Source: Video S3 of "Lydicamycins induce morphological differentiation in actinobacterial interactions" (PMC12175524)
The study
The authors grow pairs of actinobacteria from the same Danish soil site, plus laboratory Streptomyces coelicolor strains, next to each other on agar, and examine whether one strain affects the growth and development of its neighbour.

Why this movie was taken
It is one of a set of time-lapses in which Streptomyces sp. P9-2B2 is grown beside different partners. Here the captioned partner is Streptomyces sp. P9-2B4; both are environmental isolates assigned to Streptomyces platensis. No mutant or added compound is mentioned, and no fluorescent marker is described: colours are those of the colonies and agar. One whole plate of potato dextrose agar is seen, with three side-by-side pairs of colonies. The text does not say which column is which strain in this movie. Co-cultures were started from 10 µl spots of spore stock (10^5 CFU/mL), 1.5 cm apart, at 30 °C. Methods give one image every 60 min; the caption says a 10-day period. No clock or scale bar is visible.

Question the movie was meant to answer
How do the colonies of the two strains grow and change in appearance over time beside each other, and does either differ on the side facing its neighbour?

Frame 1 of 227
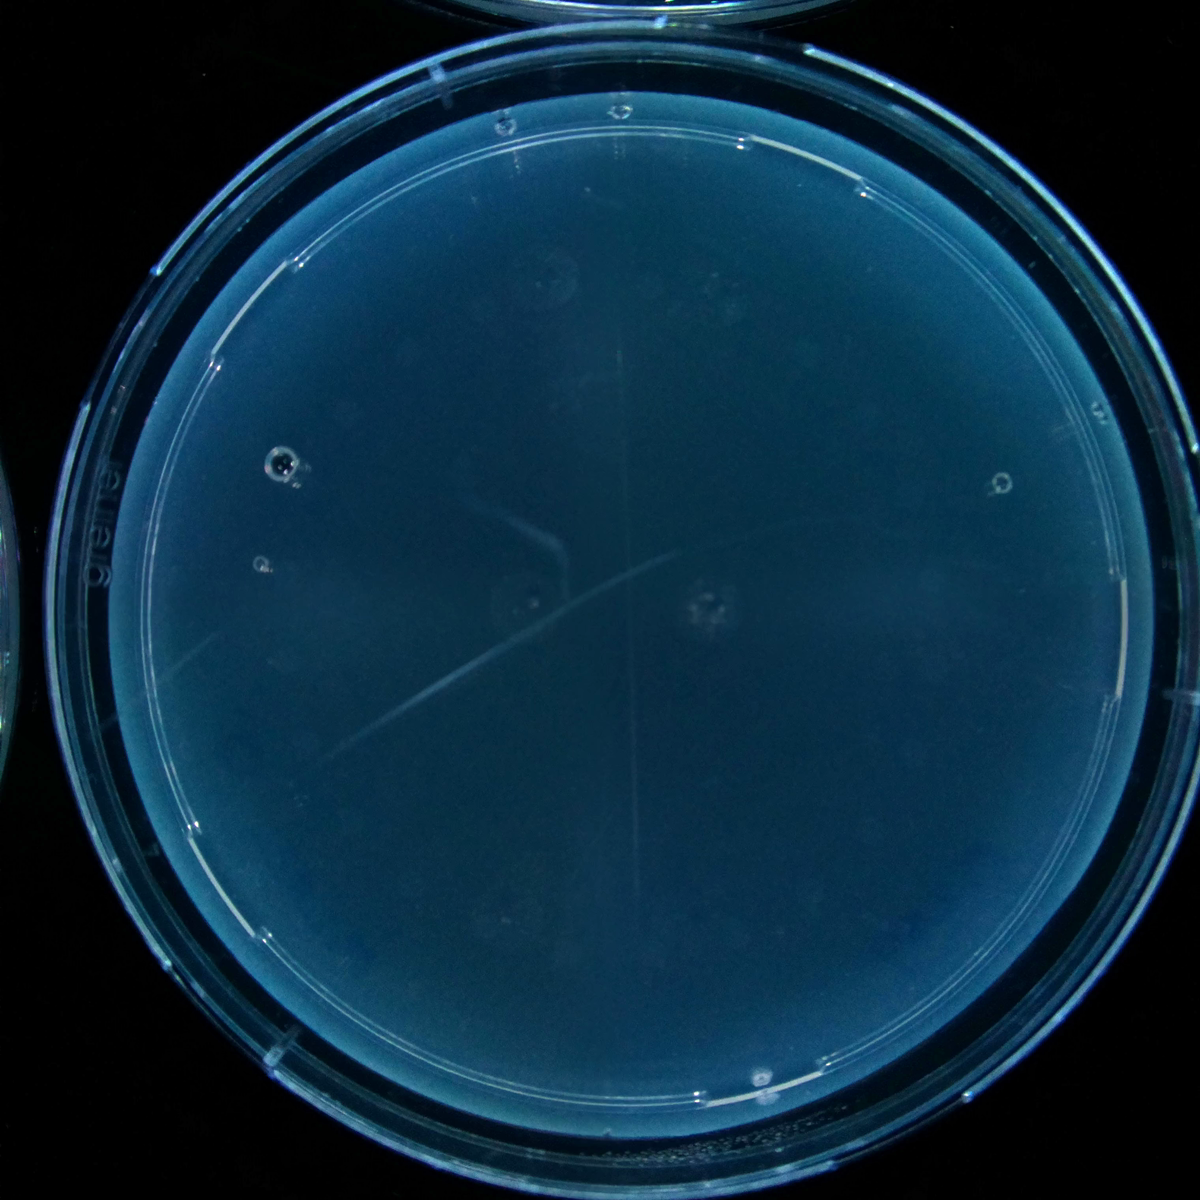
Each pair on this plate will set two soil isolates of *Streptomyces platensis*, P9-2B2 and P9-2B4, side by side on potato dextrose agar, each starting from roughly 1,000 spores in a 10 µl drop. In streptomycetes generally, a spore rehydrates, germinates and sends out hyphae that extend at their tips and branch, building a vegetative mycelium that digests and penetrates the medium. As nutrients run down, the colony raises water-repellent aerial hyphae, which divide into chains of pigmented spores, and antibiotic production often accompanies this switch. Because the neighbours sit only 1.5 cm apart, nutrient depletion, secreted metabolites, pH changes or volatiles could reach across the gap. The experiment asks whether such influences alter growth or development, which should show as a difference between a colony's facing and outer sides. Three repeated pairs help separate a consistent response from chance.

At present the spores have formed no visible mycelium. Only faint round traces mark some inoculation sites, clearest in the upper and middle pairs, and these are probably drop residue or surface marks left by spotting. The spores may be dormant or already germinating, since single cells and short germ tubes are far too small to see at whole-plate scale. Neither strain can yet be told from the other.

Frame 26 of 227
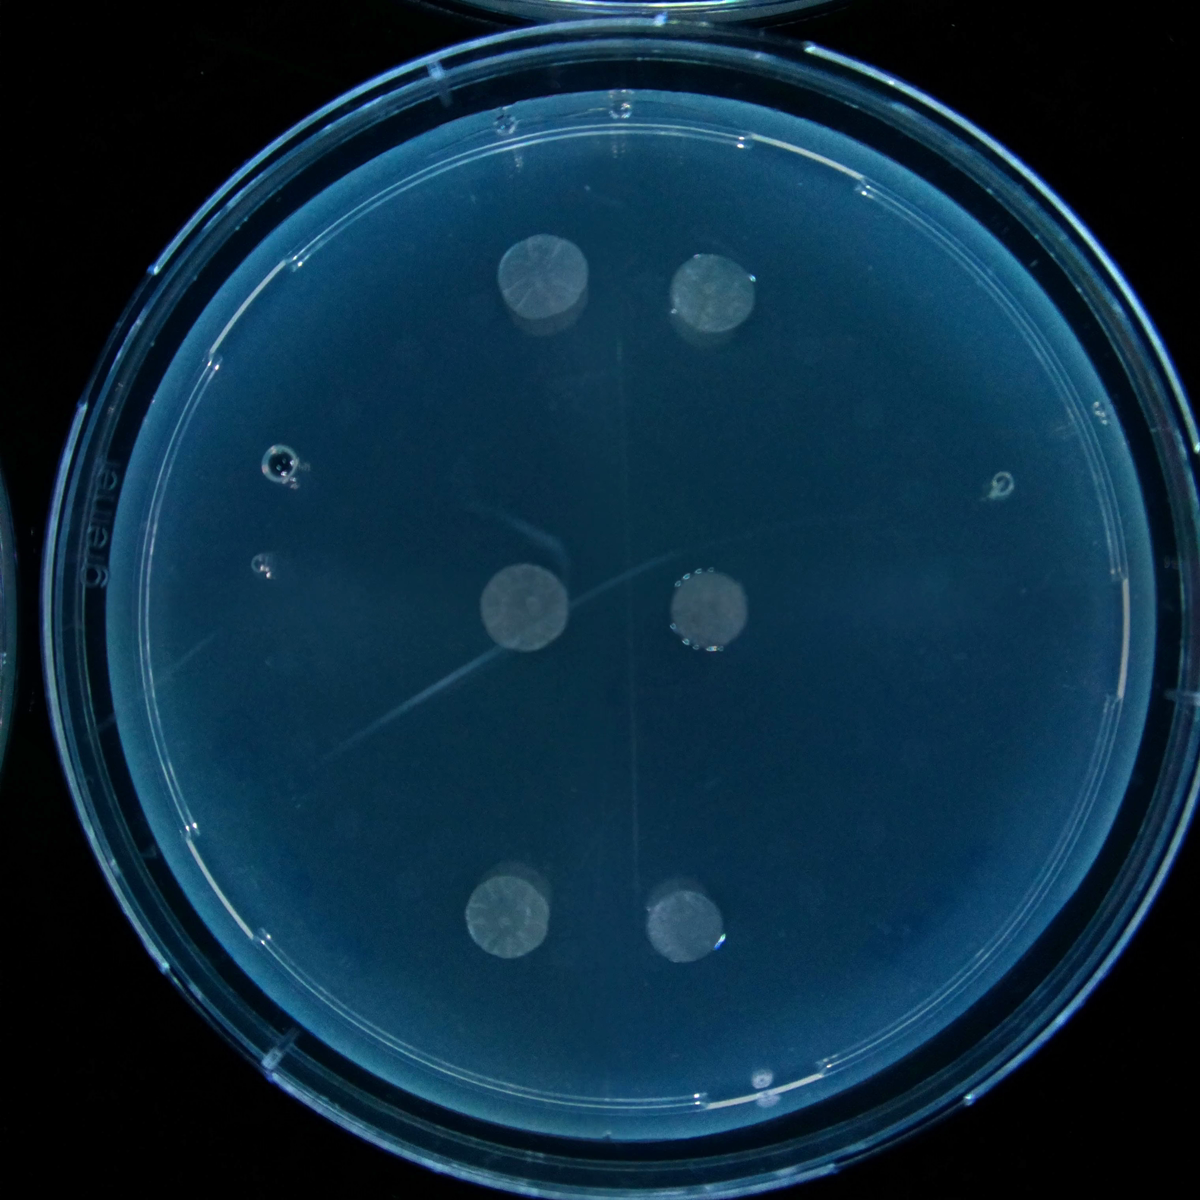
The spores have germinated and grown into six colonies. In each, the hyphae from about a thousand spores have probably branched and merged into one mycelial mat, because the discs fill in across the drop's footprint before widening slightly. The left-column strain leads: its discs are faintly visible about 12 h in and distinct by about 17 h, while its partners are still hazy. By about 25 h all six are clear, with the left colonies slightly wider. The lag repeats in all three pairs, so it probably reflects faster germination or growth, or more viable spores, rather than inhibition by the neighbour.

The thin, translucent grey discs look mainly vegetative, with faint radial texture suggesting the mat is starting to buckle. In the last few hours only the right-column colonies have gained glinting beads at their margins, probably liquid exudate, though condensation is possible. The beads do not consistently face the partner, and neither strain yet shows a facing-side growth difference.

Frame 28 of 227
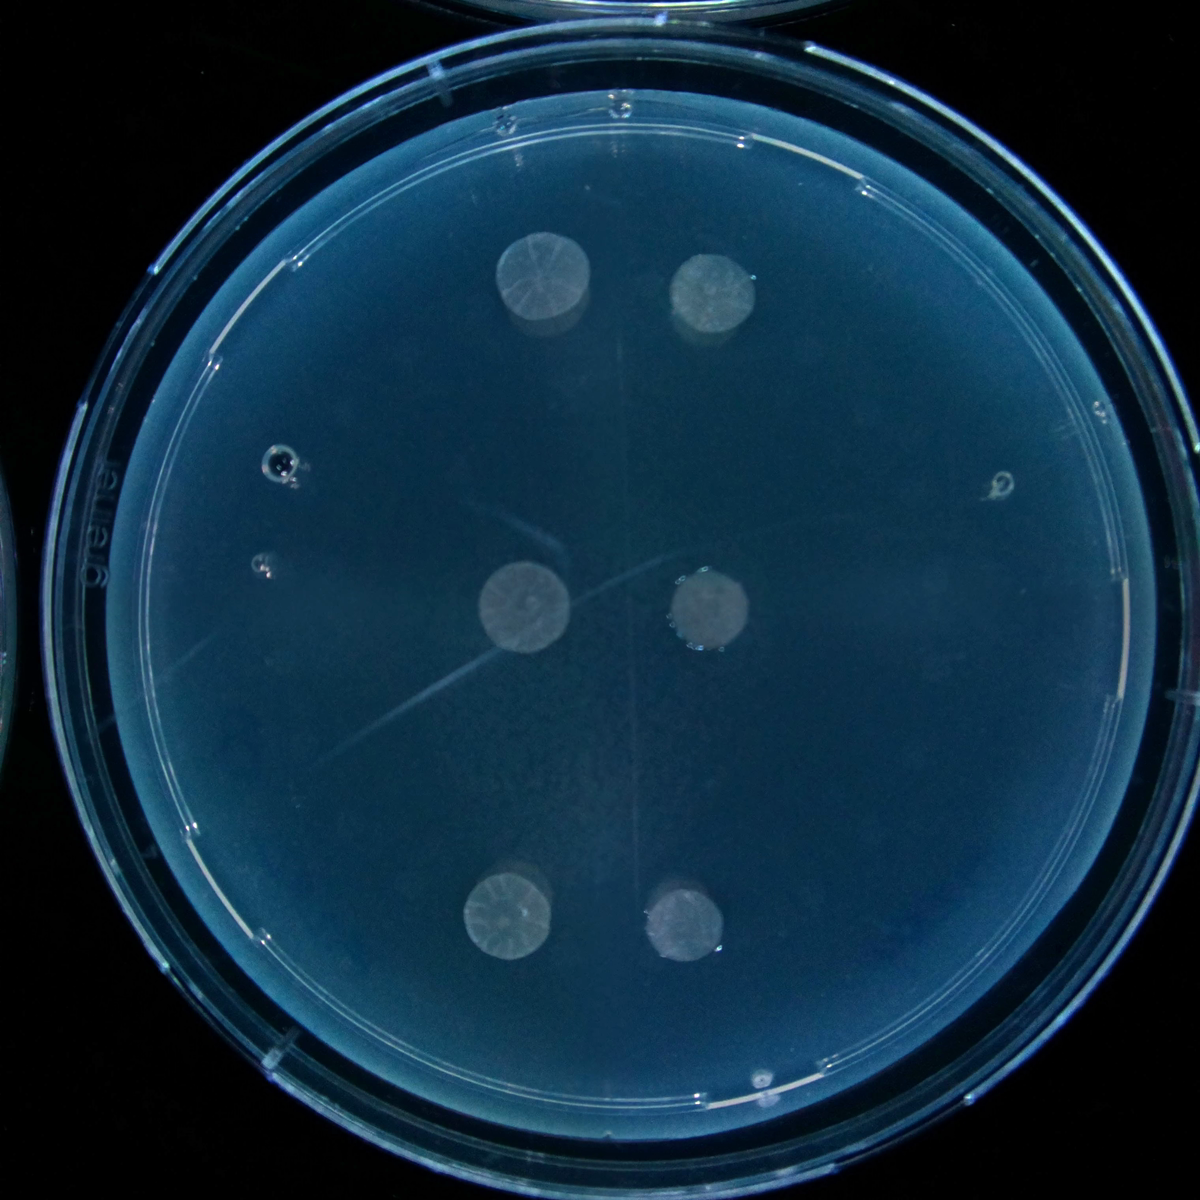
The left-column strain keeps extending its vegetative mycelium and is beginning to fold. Over about two hours its discs widen only slightly, by a few percent, while their radial creases sharpen, most clearly in the upper and lower colonies. The hyphae are probably adding biomass inside the mat faster than the edge can advance. Because the mat is anchored in the agar, compression would then throw it into spoke-like ridges, although uneven mycelial density could look similar. The right-column colonies barely widen and stay smoother, so the left strain keeps its lead.

The right-column colonies still carry marginal beads, but these are not building up: the outer glints on the upper and lower colonies shrink. A mottled haze, probably lid condensation, comes and partly clears over the same hours, so the beads remain uncertain as exudate. No colony has turned white or powdery, so there is no visible sign of aerial hyphae, and neither strain's facing edge is consistently flattened or advanced.

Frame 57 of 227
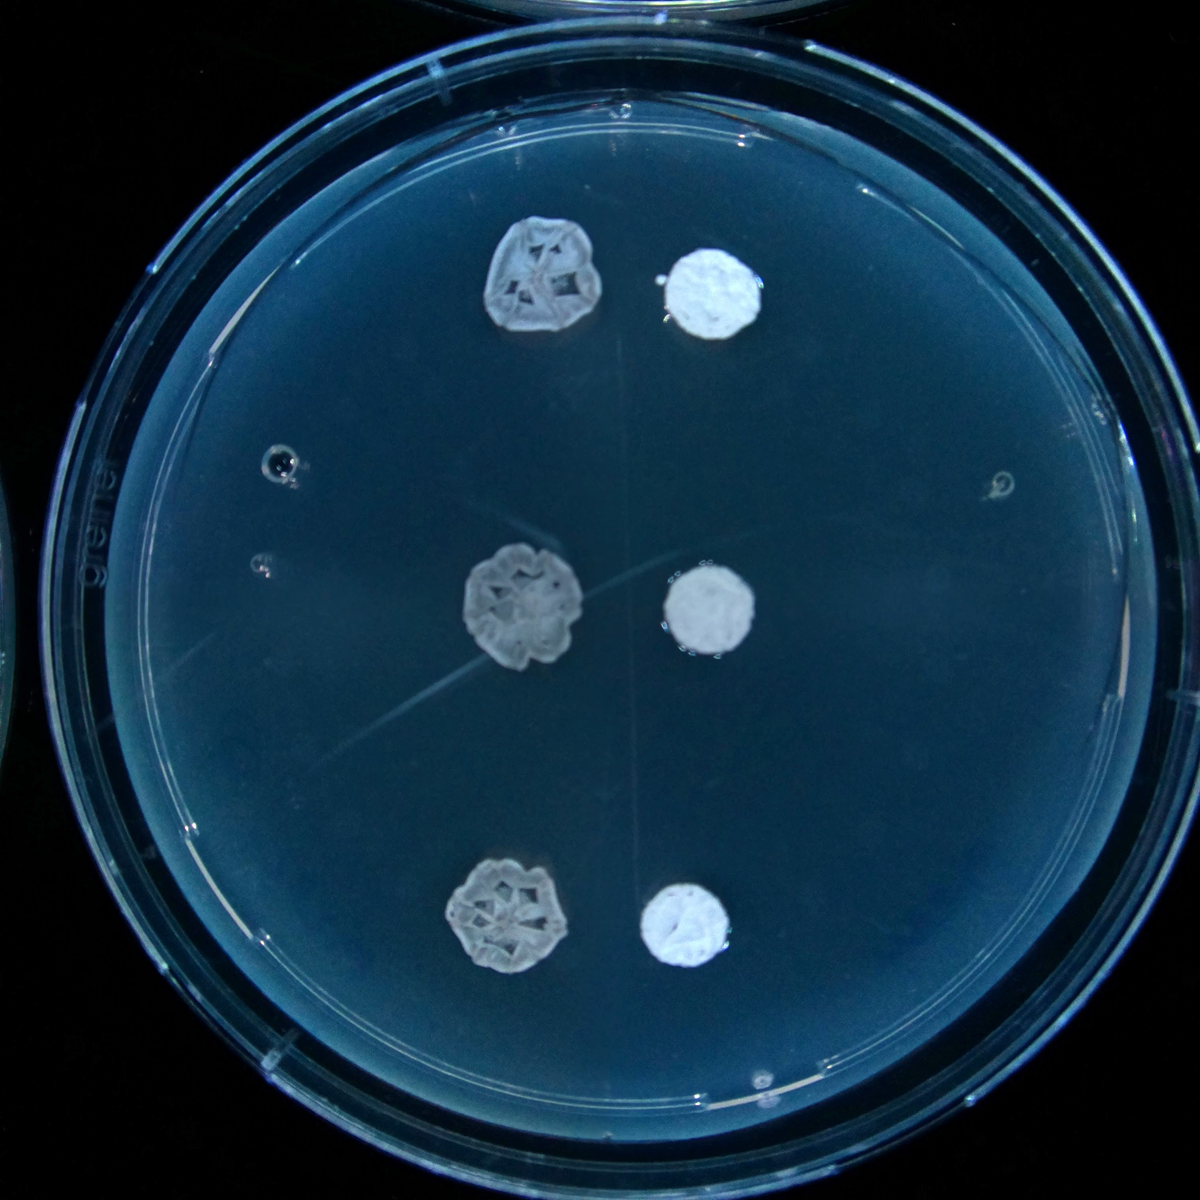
The right-column strain has switched from vegetative to reproductive growth, while its neighbour keeps building mycelium and starts to pale only late in the interval. From about 37 h the right discs turn from grey to opaque white, half-way by about 43-45 h and nearly complete by about 56 h, as expected when water-repellent aerial hyphae trap air and scatter light. Spores may follow, but no darker spore pigment shows yet. These colonies widen only about 11-18%, at a slow pace that does not drop as they whiten, so aerial growth is added without halting the margin. Their early lag was therefore not a general developmental delay.

The left strain widens by roughly 30%, but its spread slows to about a third of its earlier rate by 50 h. Its spokes deepen into ridges and a lobed rim. From about 37 h dark angular windows open between ridges, probably where the stressed mat tears or lifts. From about 50 h all three left colonies pale together and are clearly brighter by 56 h, probably the first aerial hyphae. A folded, windowed mat also forms when P9-2B2 grows alone in the study's monoculture movie, so the left column is probably P9-2B2 and the right P9-2B4.

Whitening spans whole discs, and lobes and notches ring the left colonies, so neither strain shows a consistent facing-side effect. The right colonies' marginal beads outlast the haze, which favours exudate over condensation.

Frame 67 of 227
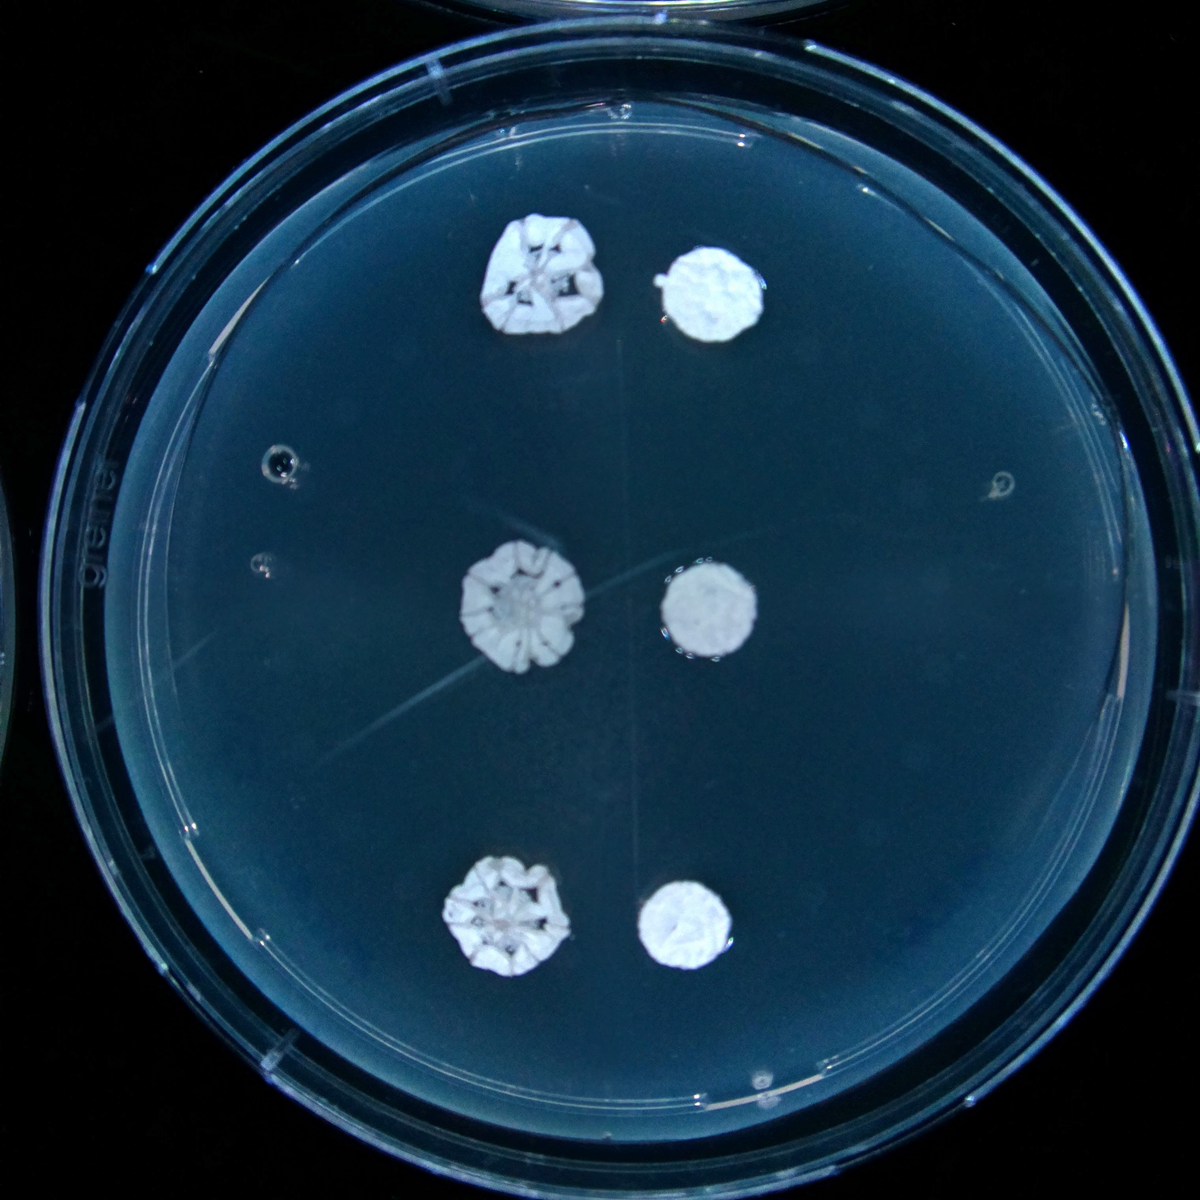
The left-column strain now makes the same switch, raising aerial hyphae over its vegetative mat roughly 13-15 h after its neighbour. All three colonies whiten together: the paling already under way reaches half its change by about 57-58 h and most of it by about 66 h, which supports the earlier guess that it marked the first aerial growth. The lobes and panels turn opaque white, while the radial creases and the middle colony's centre stay greyer, perhaps because aerial hyphae are sparser there or, in the creases, shaded. Some dark windows narrow, probably as new hyphae overgrow their edges.

These colonies widen by only 3-4%, but their spread had slowed before they began to pale. Nutrient limitation or crowding may therefore have restrained the margin and prompted development, rather than aerial growth draining the margin. The right-column colonies widen by about 5-6% and stay white, with no spore pigment showing. Whitening covers facing and outer lobes alike. In the study's pairings of P9-2B2 with two *Kitasatospora* strains, the matching colonies whiten only about 3-6 h earlier than here, so the late switch is probably mostly the strain's own schedule; a small neighbour effect on timing remains possible.

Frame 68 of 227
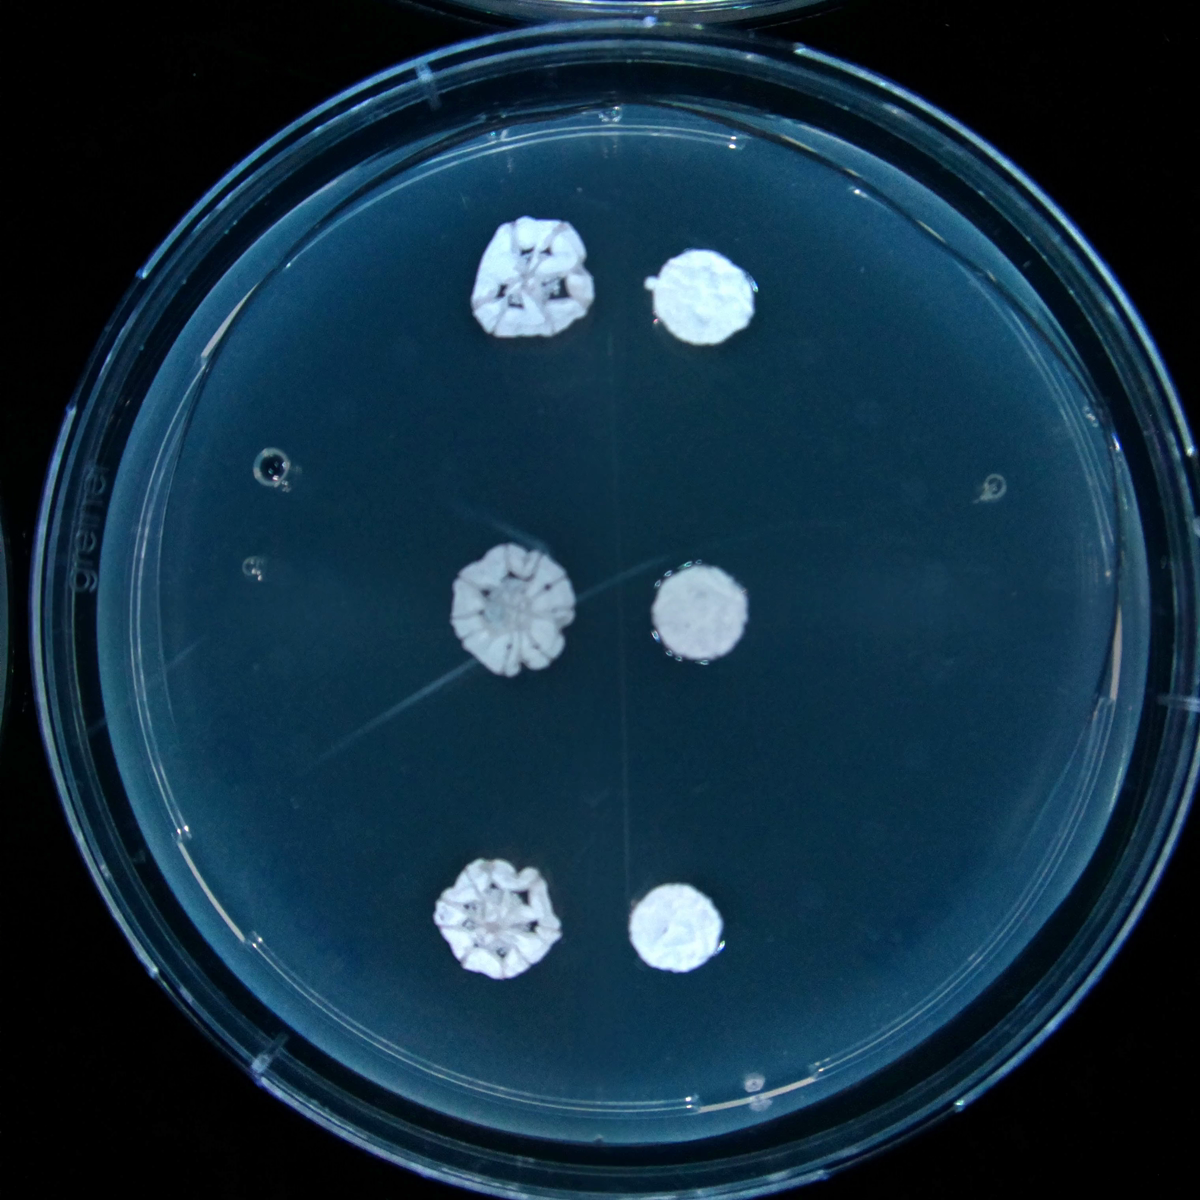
Neither strain visibly advances in this hour. The left-column colonies keep the same width, lobes and dark windows, with their creases and the middle colony's centre still greyer, so the rapid phase of aerial growth has probably passed. The right-column colonies stay white and equally wide, with no darkening that would suggest spore pigment, and their marginal beads persist. All six colonies move together with the dish and its marks, so the displacement is the plate or camera shifting, not growth toward or away from a partner.

An hour is short beside the several hours that whitening took, so hyphal septation or spore maturation could be under way without showing at this scale. The gap between partners and their facing edges are unchanged, which gives no new evidence for or against a neighbour effect.

